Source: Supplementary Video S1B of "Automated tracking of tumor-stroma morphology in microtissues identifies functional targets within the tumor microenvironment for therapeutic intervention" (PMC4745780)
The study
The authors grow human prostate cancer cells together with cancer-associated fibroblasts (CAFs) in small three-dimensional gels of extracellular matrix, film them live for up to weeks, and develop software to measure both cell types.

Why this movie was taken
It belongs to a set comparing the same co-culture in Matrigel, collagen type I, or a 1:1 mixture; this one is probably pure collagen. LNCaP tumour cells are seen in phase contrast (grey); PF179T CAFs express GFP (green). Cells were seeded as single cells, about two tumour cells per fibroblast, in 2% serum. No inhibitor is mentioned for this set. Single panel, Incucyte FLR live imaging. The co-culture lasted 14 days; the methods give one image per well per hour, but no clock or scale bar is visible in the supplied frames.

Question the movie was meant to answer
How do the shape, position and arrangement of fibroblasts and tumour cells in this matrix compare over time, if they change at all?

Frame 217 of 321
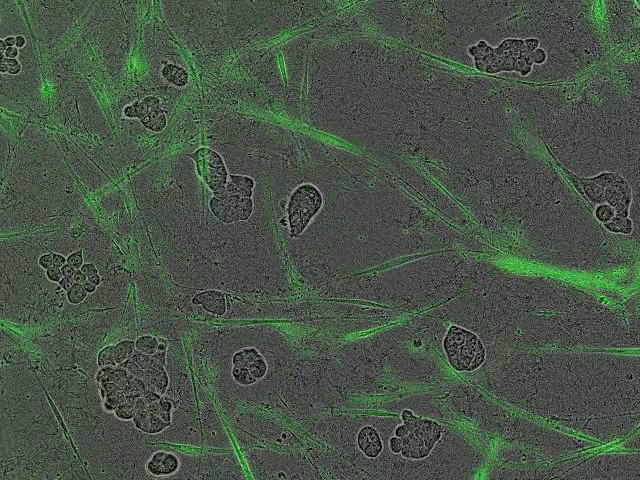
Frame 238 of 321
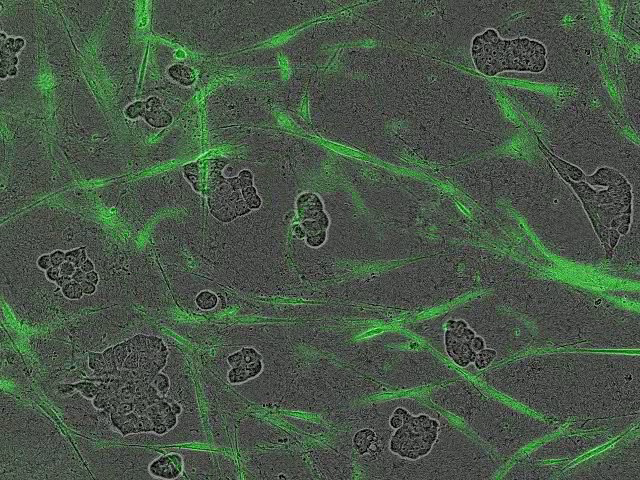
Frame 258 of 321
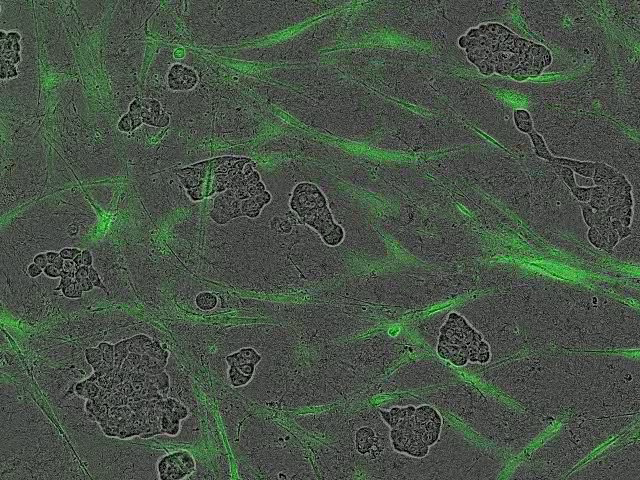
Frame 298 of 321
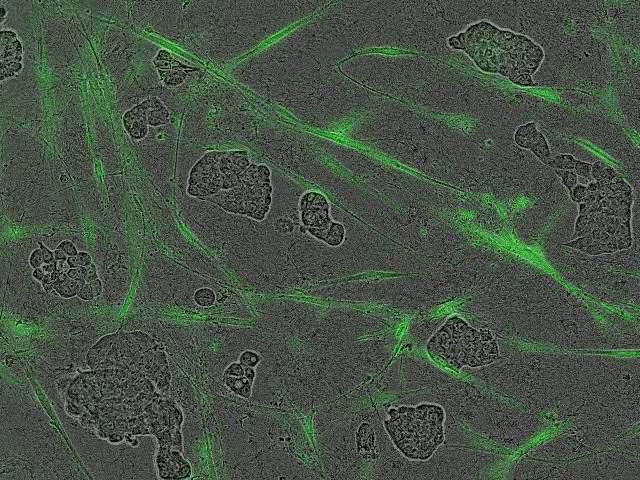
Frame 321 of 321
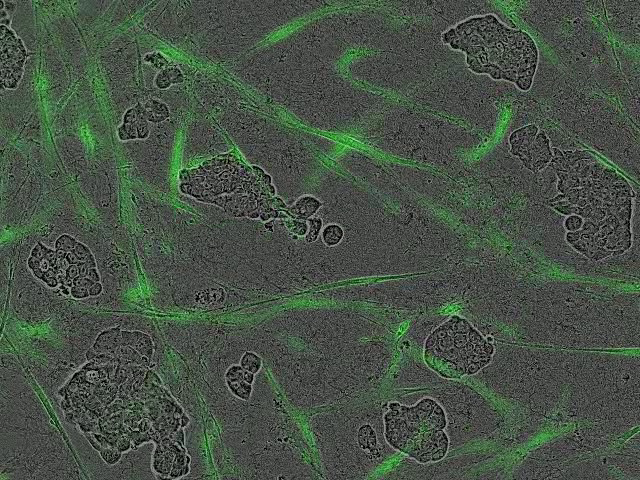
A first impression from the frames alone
A tumour chain outlives the fibroblast contact that may have started it. LNCaP cells usually form compact clusters, yet here a chain of cells with thin necks extends from the tip. It begins with the lead cell end to end with a GFP-positive strand, but the notes record the strand gone by 245 while the chain is still extended at 258, 266 and 275. Pulled tumour tips elsewhere in this movie usually relax within hours. Something else must hold this one: matrix adhesion, a remodelled fibre track, active migration or changed cell-cell junctions.

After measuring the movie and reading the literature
Pulled-out tumour chain persists as fibroblast contact changes
In one case, a short chain of prostate tumour cells drawn out along a fibroblast stayed stretched for about two days, but it met other fibroblasts for most of that time, and the paper already shows how it began.

What holds this chain out could not be tested here: there is no force, fibre or junction data, and only one optical plane. What is seen is one chain in one well.

A tumour cluster at the right edge is drawn out towards a fibroblast. From frame 235 to 241 its upper tip lengthens in line with a GFP strand. At 242-244 the outer cells are joined to the body by little more than a thread, and a rounded cell sits beside them. By 245-246 the pieces are rejoined by a neck. The chain then stays out: 65 px from a fixed neck point at 245, 62 at 258 and 266, 60 at 275 and 56 at 284, falling to 45 at 298 and 38.5 at 312. Drift is negligible. At one frame per hour that is roughly two days.

The first reader's key premise needs correction. The collinear strand leaves at 242-243, but the tip at once lies against another fibroblast. GFP is within 0-1 px of the tip in 12 of 12 measured frames from 244 to 258, and at 250-253 the lead cell flattens along it. The only gap before shortening is 260-268. The chain did not shorten then, while much later shortening came with GFP nearby, so length does not simply follow contact. Yet even that gap is uncertain: at 242 a strand that looks attached scores 12 px.

Six of six comparator episodes, on five tips picked by eye, blunt within about 2-13 frames. The contrast is not clean. One of those tips held two cells when it blunted, and a later multicellular protrusion on that cluster also lasted. Here the lead cell's shape relaxes, re-points at 268-270 and rounds again; it is the position of linked cells that persists. One divides in the chain at 247-248 and the end thickens into a lobule. The simplest account is fibroblast-led extrusion, then retention in matrix and growth in place. Collagen bundles can outlast traction, but a dark line at 164-170 did not hold its tip.

The source paper prints this event: Fig. 3A, upper row, matches frames of about 232 to 244, read as fibroblasts pulling and leading. What follows was not found there. Its legend names the Matrigel/collagen mixture, whereas the mixture panels in Fig. 2A match s004, so one label may be wrong. Fibroblast-led chains are known elsewhere. What is left as new is the aftermath of one chain.

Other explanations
1) Fibroblast contact never really ends (serial partners or out-of-focus cells hold the tip). For: tip-to-GFP 0-1 px in 12 of 12 measured frames at 244-258 and 0-2 px in most of 270-293; re-pointing at 268-270 as GFP returns; frame 242 shows that dim contact can score 12 px. Against: no recoil in the 260-268 gap; shortening while GFP is near. 0.3.
2) Active tumour-cell migration or partial EMT holds the chain. For: Fig. 3F shows vimentin and tip actin in CAF-facing protrusions. Against: no lasting outward progress after about 250; the lead cell rounds up. 0.1.
3) Chain cells are unlabelled fibroblasts. Against: continuity with the cluster, rounded tumour-like division, incorporation into a lobule. 0.03.
4) Artefact (drift, splice, focus). Against; same sequence printed in Fig. 3A. 0.02.

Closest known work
Nearest: PMC4745780 (source, opened): the same event to about frame 244. Left as new: only its aftermath in one chain (rejoining, change of fibroblast partner, division in place, about two days' persistence). PMC8375131 (opened in passages): chains or clusters of epithelial-like breast cancer cells follow fibroblasts out of spheroids; its introduction cites track-following and E-/N-cadherin pulling (Labernadie 2017, not opened); no contact-loss timing in passages read. PMC6342997 (opened in passages): cancer cells move on fibroblast protrusions in collagen and some leave at the tips; other lines. PMC5635002 (opened in passages): collagen bundles persist after traction is released; a possible holding mechanism, no tumour chain. PMC6478854 (abstract only): fibroblast contraction deforms collagen at long range; macrophages.

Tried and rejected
'Contact gone by 245', by tip-to-GFP distance against a regional null: rejected; the 260-268 gap is undecided, because frame 242 scores 12 px although it looks attached. The loosest threshold (12) is weak: about a quarter of the region lies on it. Drift and repeated frames: none. GFP in chain cells: none above weak colour noise. 'Tips elsewhere relax within hours': holds for 6 of 6 episodes viewed, chosen by eye; the upper-left cluster's later protrusion persisted longer. 'Several cells prevent relaxation': one counter-case, so not claimed. The chain was not found in s002, s004 or s005. Seven literature searches returned nothing stating how long a tumour chain outlasts fibroblast contact; they cover open titles and abstracts only.

